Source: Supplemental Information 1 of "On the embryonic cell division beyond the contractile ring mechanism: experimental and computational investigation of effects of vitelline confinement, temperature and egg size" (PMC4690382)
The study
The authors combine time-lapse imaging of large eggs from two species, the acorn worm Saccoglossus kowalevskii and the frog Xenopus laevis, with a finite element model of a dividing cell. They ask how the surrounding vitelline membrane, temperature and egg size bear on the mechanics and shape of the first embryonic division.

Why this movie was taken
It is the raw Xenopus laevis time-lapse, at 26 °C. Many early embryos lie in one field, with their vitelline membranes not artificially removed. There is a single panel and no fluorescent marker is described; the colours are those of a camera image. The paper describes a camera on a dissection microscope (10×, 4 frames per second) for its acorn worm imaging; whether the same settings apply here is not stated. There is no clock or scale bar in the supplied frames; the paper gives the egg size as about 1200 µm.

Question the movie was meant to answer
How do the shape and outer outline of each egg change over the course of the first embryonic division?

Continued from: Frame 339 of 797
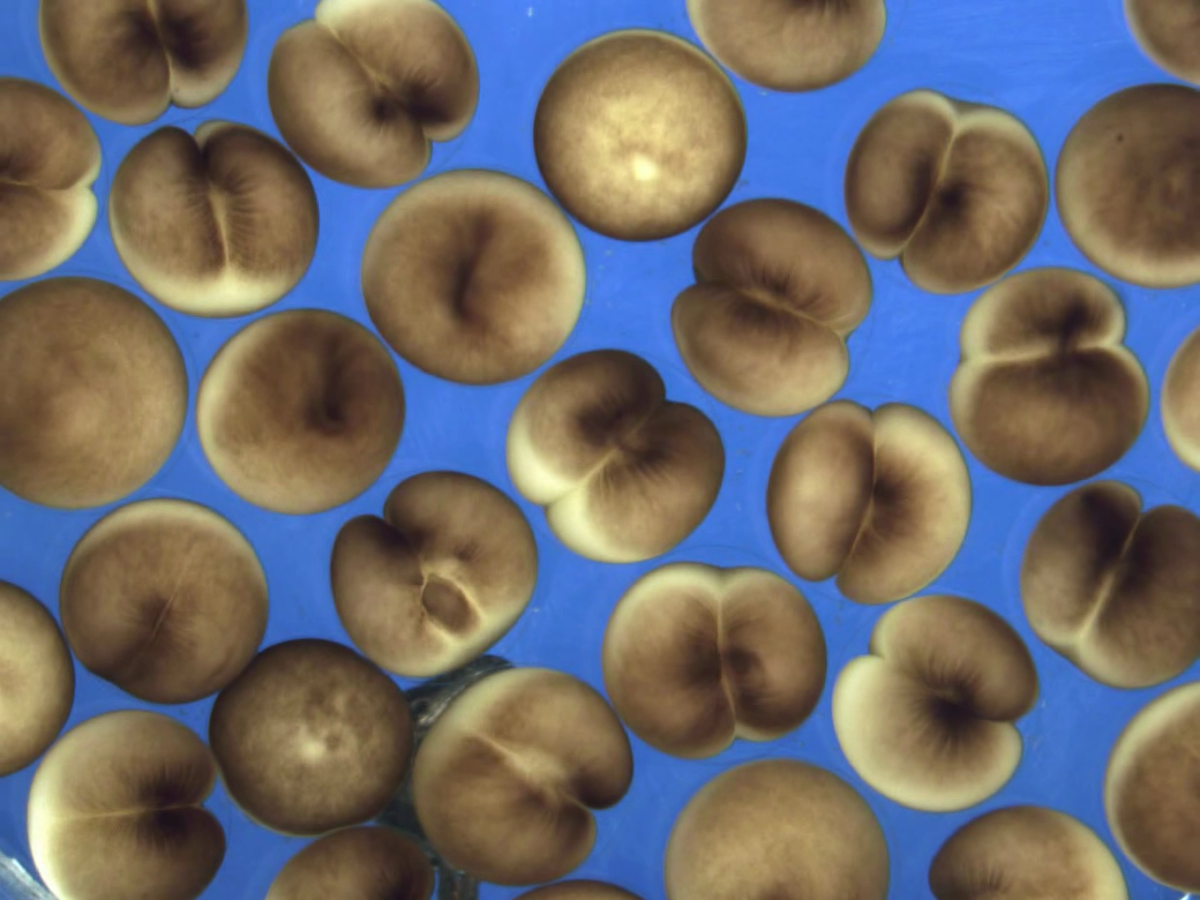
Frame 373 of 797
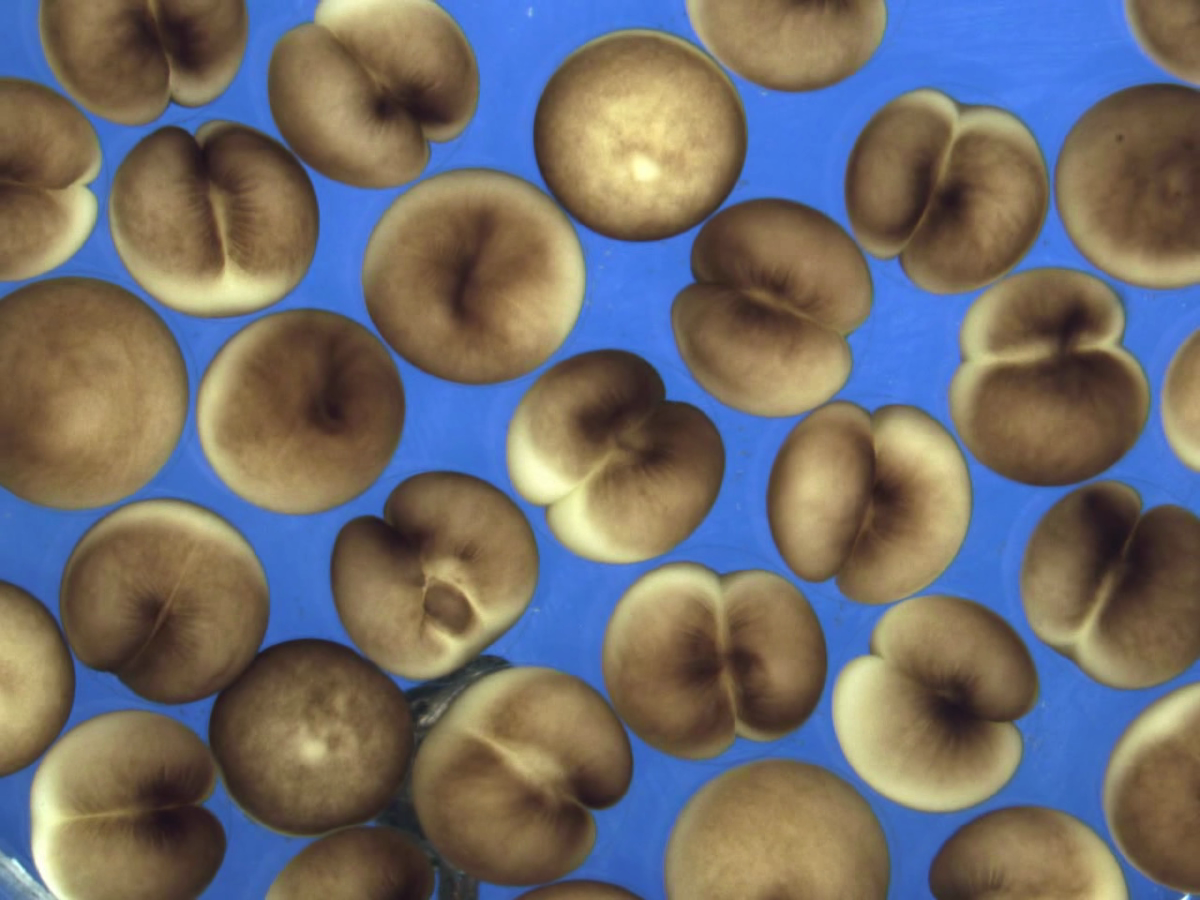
The latecomer beside the dark mottled egg is now both extending and tightening its furrow, while most other eggs hold their shape. Its pale line grows from the dark patch across pigmented cortex toward the paler far side, creases fan more densely around the patch, and the flattened corner becomes a shallow notch. The far margin is still round. The change is gradual, as expected if actomyosin is added at the advancing tip while the older segment keeps contracting and gathers in the neighbouring cortex.

In the forked egg, the pale branches around the pigmented island look slightly broader and the island a little smaller. That could be new unpigmented membrane spreading between the branches or the trapped patch being drawn inward; the change is too small to decide.

Mature clefts and lobed outlines barely change, so any further division is probably internal or on the hidden side. I see no added elongation. The straight-streaked and mottled eggs remain uncleaved, long after their neighbours began.

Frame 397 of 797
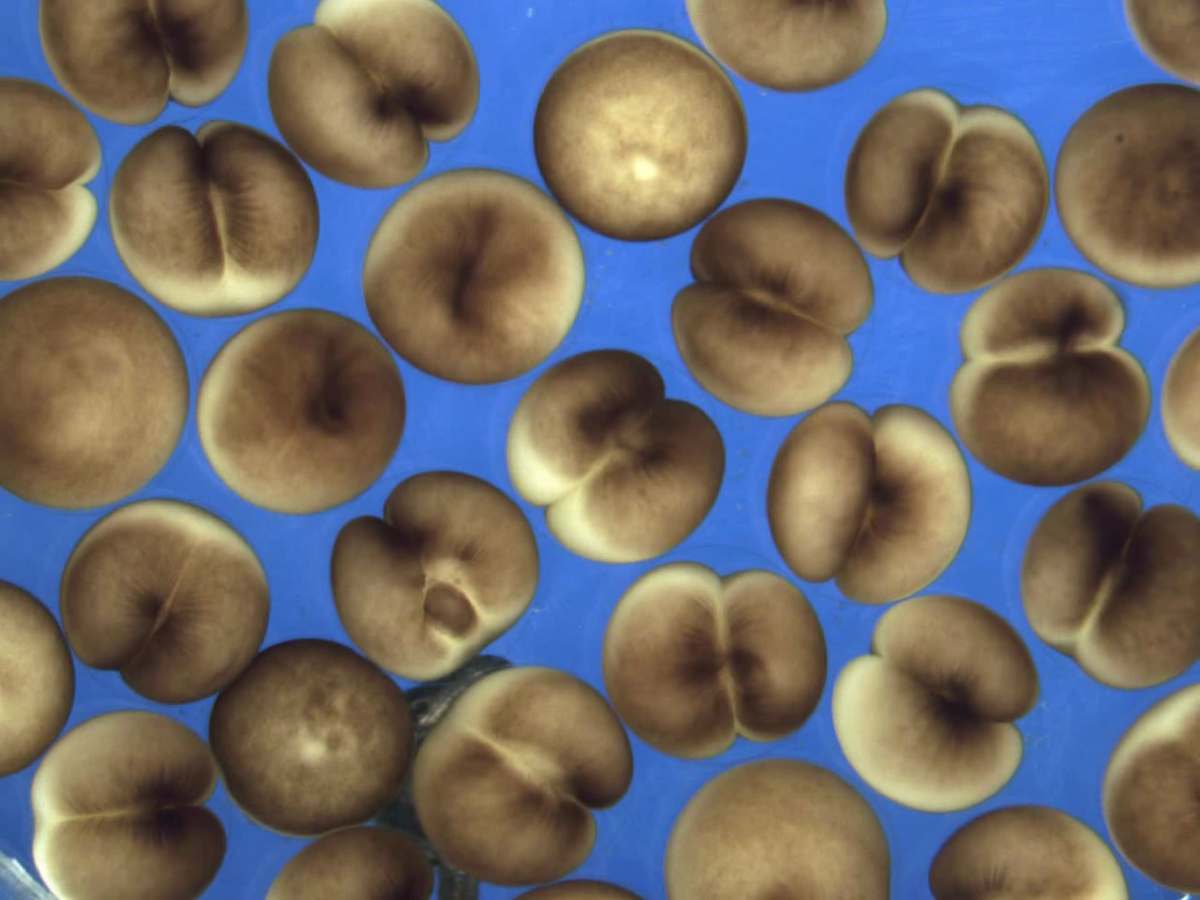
The latecomer beside the dark mottled egg is still carrying its furrow forward on two fronts. Its pale line lengthens steadily through pigmented cortex toward the paler far margin and broadens a little, while the notch near the dark patch deepens slightly and creases still fan around it. The far margin stays round, so the advancing tip has probably recruited actomyosin there without yet producing enough tension to dent it.

The neighbouring egg with an off-centre dark patch, uncleaved until now, carries a faint, fine line pointing away from that patch, and it becomes a little easier to see. Its outline is unbroken. This may be another furrow starting late, but a pigment crease is possible; a dent where the line points would settle it.

The dark mottled egg keeps the same blotches beside its pale spot, with no sign of pigment movement or a furrow. The forked furrow and mature clefts barely change, and no egg elongates further. The streaked egg remains uncleaved.

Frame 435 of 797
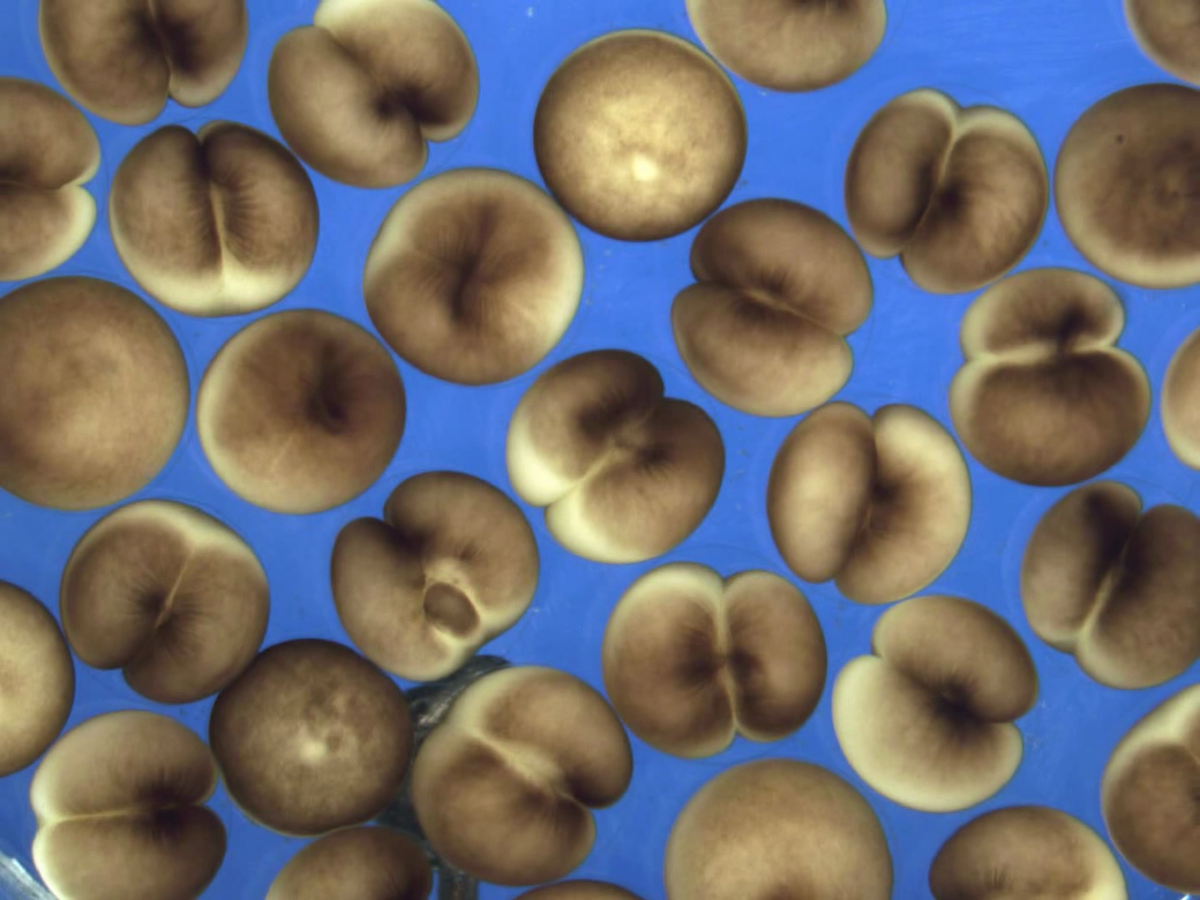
The straight-streaked egg, until now apparently inactive, is probably beginning a late cleavage. Fine creases appear between its dark streak and the nearby pale margin, and that margin gradually changes from round to flattened, with a shallow corner. This suggests that cortical tension is rising locally, presumably from newly assembled actomyosin. The corner lies to the side of the streak rather than at its end, so the streak itself is probably gathered pigment and not the furrow path. My earlier view of this egg as a non-divider now looks wrong, though a deeper notch would confirm that.

In the latecomer beside the dark mottled egg, the furrow has now reached the paler far margin, which flattens and begins to dent where the line meets it. Contraction is therefore following the advancing tip into that cortex.

The neighbour with the off-centre patch keeps its faint line but stays round, so furrowing there remains unproven. Mature clefts hold their shape without added elongation, and the mottled eggs remain uncleaved.

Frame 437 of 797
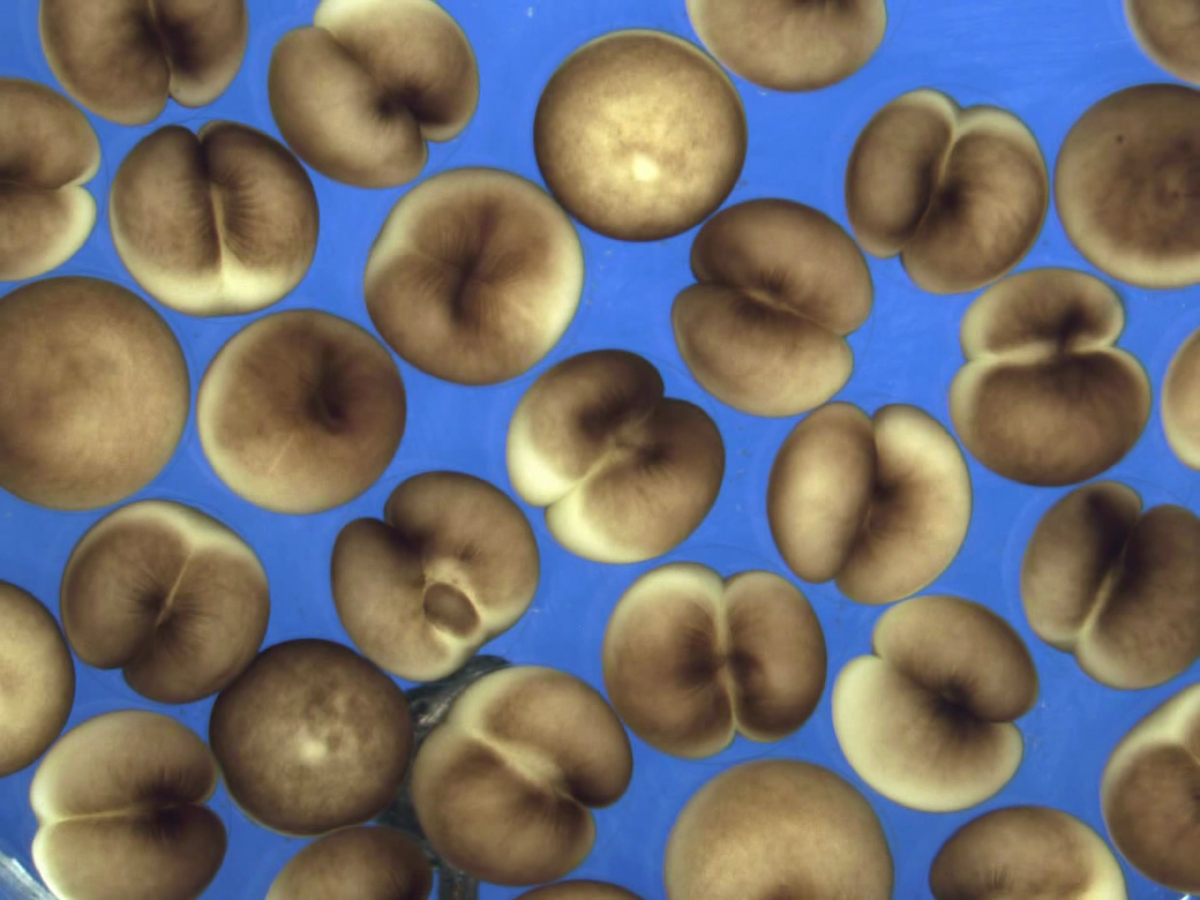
The embryos show no resolvable progress over this very short interval. The streaked egg keeps its fine creases and its shallow corner in the pale margin, without deepening into a notch. Its late cleavage therefore remains probable but unconfirmed. The neighbour with the off-centre dark patch still has a short, faint line across its paler cortex and an unbroken round outline, so a late furrow and a simple pigment crease both remain possible.

Established clefts, the creases beside them and the forked furrow's pigmented island also hold their form. This fits slow cleavage, in which cortical tension and membrane addition reshape such a large, yolky cell only over many frames. It does not show that contraction has stopped, because steady tension or progress inside the yolk would be invisible here. No egg elongates further, and the mottled eggs remain uncleaved.

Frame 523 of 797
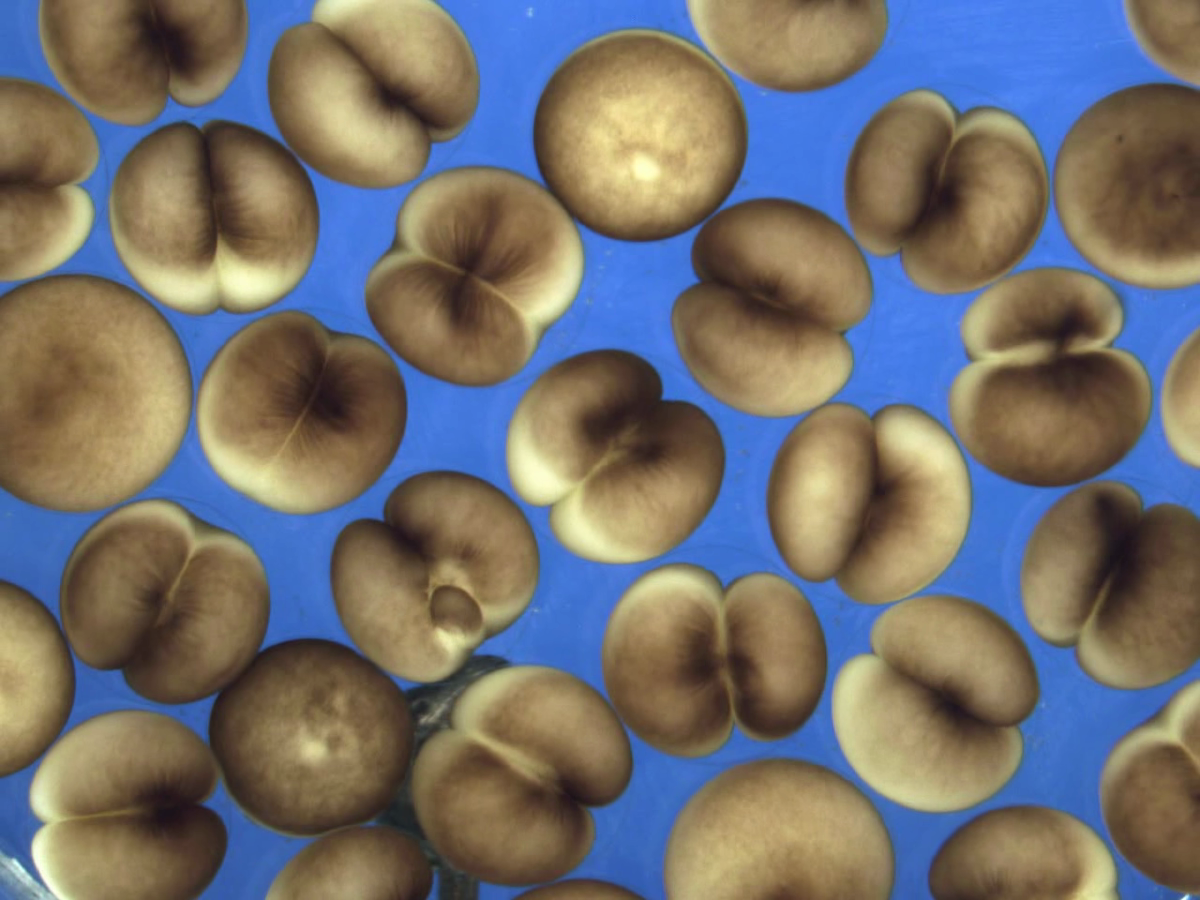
Two late embryos are now cleaving, so part of this batch was delayed rather than inactive. The straight-streaked egg turns its shallow corner into a deep notch, extends a pale line across the dark streak, and then dents the opposite margin. The furrow crosses the streak at an angle, confirming that the streak is gathered pigment and not the division plane. Its neighbour with the off-centre patch first flattens the margin near the patch, then notches it as its faint line strengthens and runs through the patch. Creases fan from that line, so it was a furrow after all. Local actomyosin contraction presumably drives both.

Two older eggs show a later phase. Their lobes meet in a sharper, darker fold, much of the pale band disappears from view, and creases fade. The young blastomeres are probably pressing together as cortical tension eases.

Outlines become more bilobed without marked elongation, and the mottled eggs remain uncleaved.

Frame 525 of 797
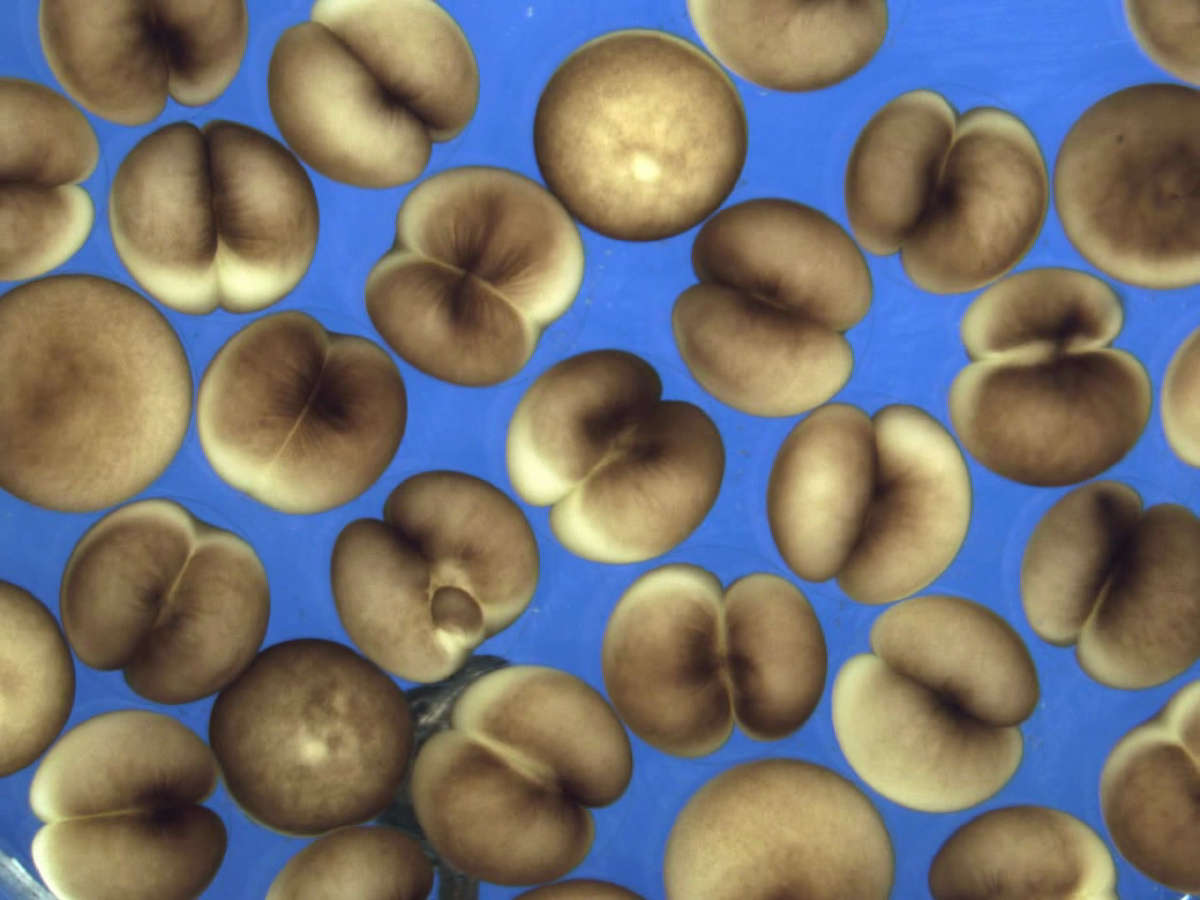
The embryos make no resolvable progress over these two frames: every furrow, lobe and crease keeps its form, including the recently deepened notches in the two late cleavers and the forked furrow's pigmented island. The mottled eggs also remain round and uncleaved. This fits slow cleavage of a very large, yolky cell, but cannot tell us whether furrow contraction has paused, because ingression through the yolk or on the hidden side would not show at the surface.

The held shapes do show that the bilobed outline is stable over this brief interval. Cortical tension, adhesion between the young blastomeres and confinement by the envelope could each help maintain it. A fine, smooth arc runs close to the lobes of several embryos and spans their notches, as in both late cleavers, without dipping into the furrow. That is how a vitelline envelope should look around a cell that pulls away from it only at the furrow, though an inner jelly surface is possible. Away from the notches the lobes lie close to this arc, so it could limit elongation; closeness alone does not prove that it pushes back.

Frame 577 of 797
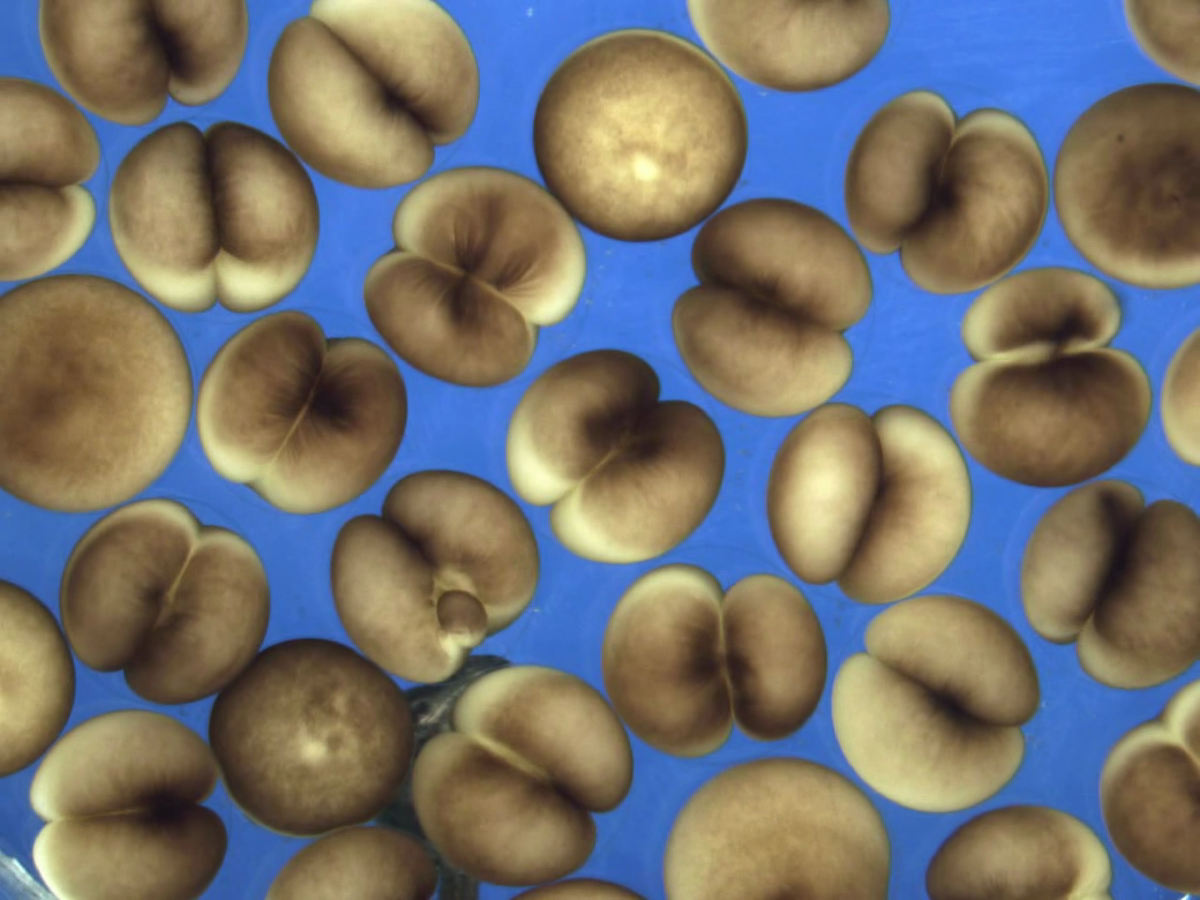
The last clearly delayed embryo, the one with the off-centre dark patch, is now carrying its furrow to the far side. Its pale line sharpens through the pigmented cortex, the notch by the patch deepens, and the pale far margin gradually flattens and then dents where the line meets it. This fits actomyosin being added at the advancing tip and tightening after a delay, the same order seen in earlier cleavers.

In several older embryos, pale furrow bands narrow into thinner seams or darker folds. The blastomeres are probably being drawn together, hiding the unpigmented membrane between them; loss of that membrane is less likely. In the forked embryo, the pigmented island shrinks slightly and shifts within its pale surround. It may be sinking into the cleft or being covered as the lobes close, though a small separate fragment of cytoplasm is also possible.

Mature outlines stay bilobed without marked elongation, and the mottled eggs remain uncleaved.

